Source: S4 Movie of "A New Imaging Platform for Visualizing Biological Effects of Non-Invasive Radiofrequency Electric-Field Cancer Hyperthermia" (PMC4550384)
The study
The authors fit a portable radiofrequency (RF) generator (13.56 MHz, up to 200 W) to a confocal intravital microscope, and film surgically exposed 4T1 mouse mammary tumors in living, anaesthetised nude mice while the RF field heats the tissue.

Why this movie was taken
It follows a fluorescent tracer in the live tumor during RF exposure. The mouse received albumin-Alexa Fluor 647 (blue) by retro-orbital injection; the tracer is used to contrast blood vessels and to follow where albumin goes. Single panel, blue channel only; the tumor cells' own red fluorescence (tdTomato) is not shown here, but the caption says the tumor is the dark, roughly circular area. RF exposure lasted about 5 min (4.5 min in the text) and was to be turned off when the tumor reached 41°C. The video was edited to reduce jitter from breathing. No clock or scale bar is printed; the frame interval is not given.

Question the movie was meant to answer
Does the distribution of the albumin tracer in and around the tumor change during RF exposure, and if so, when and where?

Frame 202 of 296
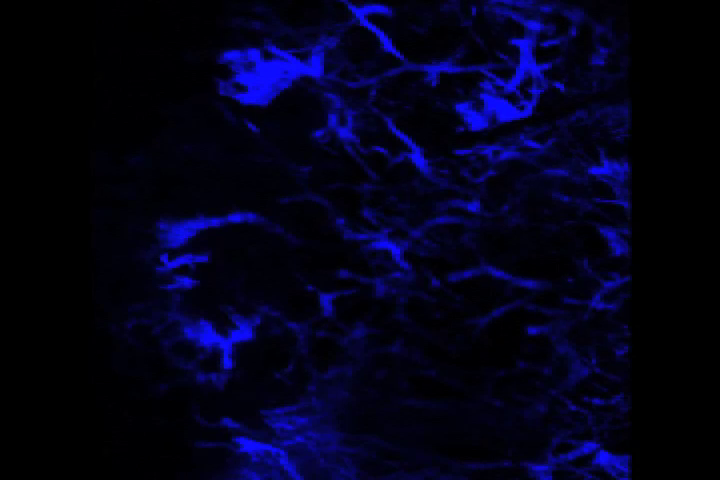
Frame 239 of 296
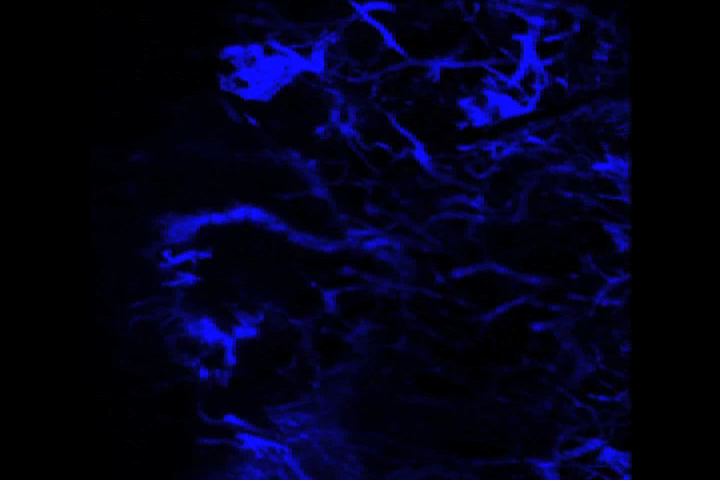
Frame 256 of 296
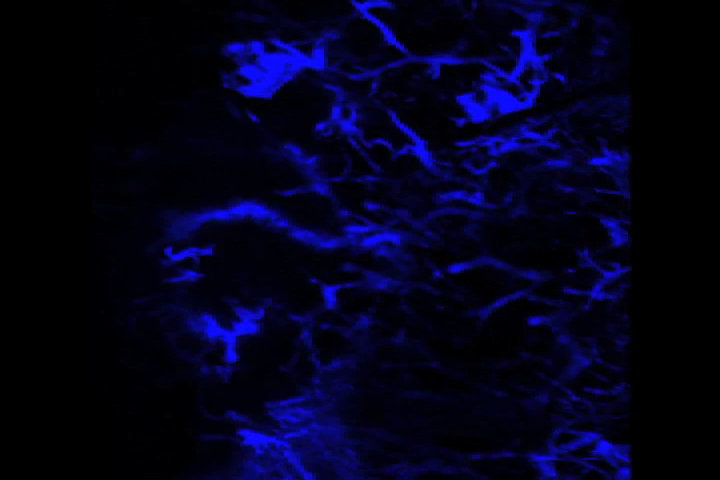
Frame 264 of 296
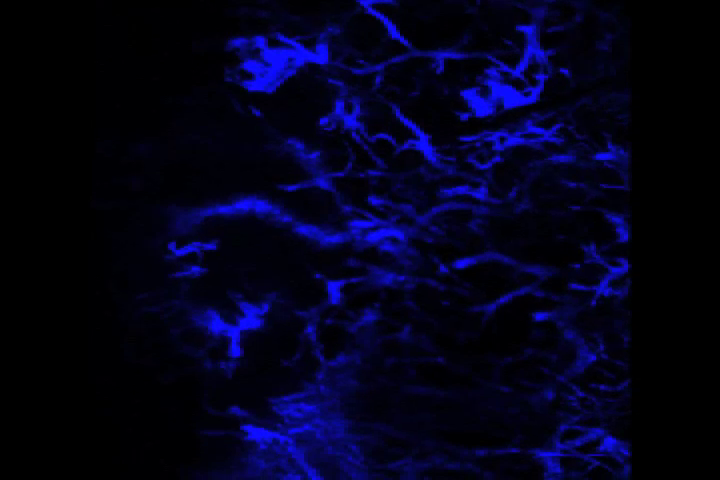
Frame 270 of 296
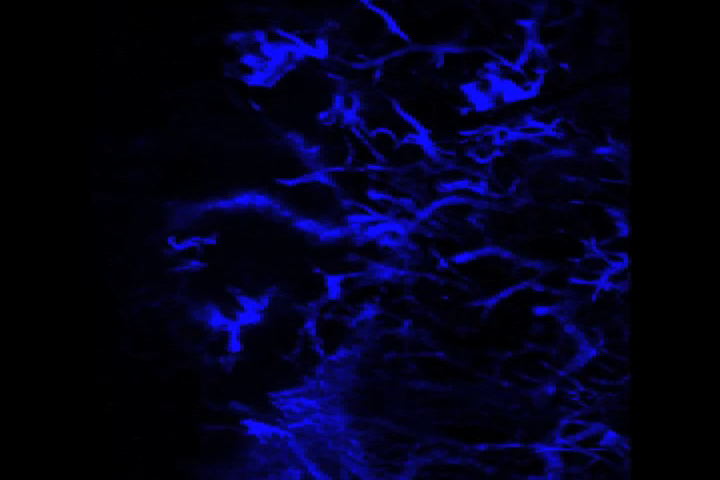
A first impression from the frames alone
Bright segments travel along two separate vessels in the same direction while the arch fills toward the network. Seen in frames: at 211 the brighter part of the curved vessel is near its tumor-facing limb. At 220 it is farther along, and at 228 near the far end of the curve. A bright spot on the thin line below also sits farther from the tumor at 228 than at 220. The inner end of the arch extends toward the network over the same period. The notes treat these as separate gains and losses, not as one travelling front. Inference: a tilted focal plane sweeping through inclined vessels would move bright segments in parallel like this. A slow plasma or perfusion front along a connected route is the biological alternative, but plasma normally crosses such a distance far faster than over many frames. Either reading helps to separate optics from flow.

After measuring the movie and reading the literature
Bright dye plugs creep along two vessels
In one recording of one mouse tumor under radio-wave heating, two short bright segments of fluorescent albumin moved outward from the tumor edge along two vessels in about 20 frames, and whether this was slow plasma flow or a small focus shift could not be settled.

The moving segments are real, in 2 of 2 vessels named and in one recording of one mouse. A bright segment moves along the curved vessel from frame 208 to 227 and another along the thin vessel below from about 208 to 230, at 3.9 and 5.0 px/frame, both away from the tumor. Each begins as a stationary node that vanishes as the segment departs, and intensity rises and then falls at 5 of 5 fixed points. The arch vessel in the tumor fills in the same direction, its front reaching the inner part at 216-217.

Whether anything flowed is not settled. The deciding tests, labelled red cells or a z-stack, do not exist. A substitute, looking for the arch as a dark lumen in tumor red before it filled, was clear at only 2 of 8 positions, and the shadow deepened with filling at 6 of 8, which fits refocusing or dilation. Tumor red doubles and falls over the recording, both vessels had already dimmed progressively at 105-128, two of eight green specks fade in the window, and steps in the vessel region track steps elsewhere. A later paper from the laboratory reports thermal movement of the focal plane.

Against optics in this particular window, tumor red texture stays at 0.98-0.99 and edge red at 0.97-0.99 while edge blue drops to 0.82-0.87. None of six control structures pulses, although two drift down by 16-20%. A search for ordered travelling segments returned 2 of 206 blobs, both on these vessels; it also fired once, on the thin vessel, at 95-132, when normal tissue changed more. The segments lie where there is almost no tdTomato, so a small shift through two shallow vessels remains possible.

I put slow movement of albumin-rich plasma at 55% and a focal sweep at 35%. At about 3 µm/px and an assumed 1.1 s per frame the speed is 11-14 µm/s, so flow would have to be nearly stagnant. That the arch displaced the plasma is inferred from timing, and nothing here tests heating as the cause.

S3 is the same recording, so there are 0 independent repeats. Fig 7 shows the filled arch but not the segments, and the text passages read do not mention them.

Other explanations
1. Tilted focal plane or thermal expansion sweeping through inclined vessels, about 35%. For: tdTomato mean rises from 43 to 96 and falls to 39 over the recording, which tracer cannot cause; similar speeds and one direction in both vessels; both vessels also dimmed progressively from the tumor side at 105-128; specks fading; red shadow deepening at 6 of 8 arch positions; frame-to-frame steps in the vessel region track steps elsewhere (rho 0.40-0.58); the same laboratory reports thermal focal-plane movement. Against: stable red texture in this window, and 0 of 6 controls pulsing. The plugs run through tissue with almost no tdTomato, so red texture tests their neighbourhood, not their own depth.
2. Real flow modulated by small z motion: about 8%, not separable here.
3. Registration, codec or editing artefact: about 2%; continuous ridges on two curved paths in both encodings.
4. Extravasation along the vessels: unlikely, since brightness falls behind the segment at 5 of 5 points.

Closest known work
Nearest, PMC4927593 (opened in part): same laboratory and method, Alexa 647 albumin under RF; reports focal-plane movement and warping from thermal expansion, manual refocusing and bypassing of out-of-focus frames. That is the main rival; no ordered plugs in the passages read. PMC4550384 (opened): same recording; albumin gain and end state. PMC8534089 (opened in part): heating may change perfusion, fluid flow and tissue volume; no slow front in passages read. PMC10000497: a word search returned no match, so only its abstract was used: mild hyperthermia raises tumor microcirculatory flow. PMC8426228, abstract only: first-pass imaging of tumor vessels. Left as new: the ordered outward travel of two bright segments in this recording, described but not explained.

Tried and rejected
Dark-lumen test along the arch: clear before filling at 2 of 8 positions, shadow deepens at 6 of 8; leans against a fixed focus. Green specks, 8 followed within S3 176-221: three roughly steady, two fading (one at the tumor edge, where the colour subtraction may be contaminated; it looks steady by eye), one gaining, two already dim. Palindrome test for refocusing: weak, 0.3-0.4 after frame 265, decides nothing. First registration, capped at 25 px, broke after frame 275 and was replaced. The all-pixel transient map gave mostly small unordered spots, plus a late spot cluster at lower left not followed up. One script ran out of memory after its red-channel output; the rest was rerun. No tool calls remained for further tests at revision.

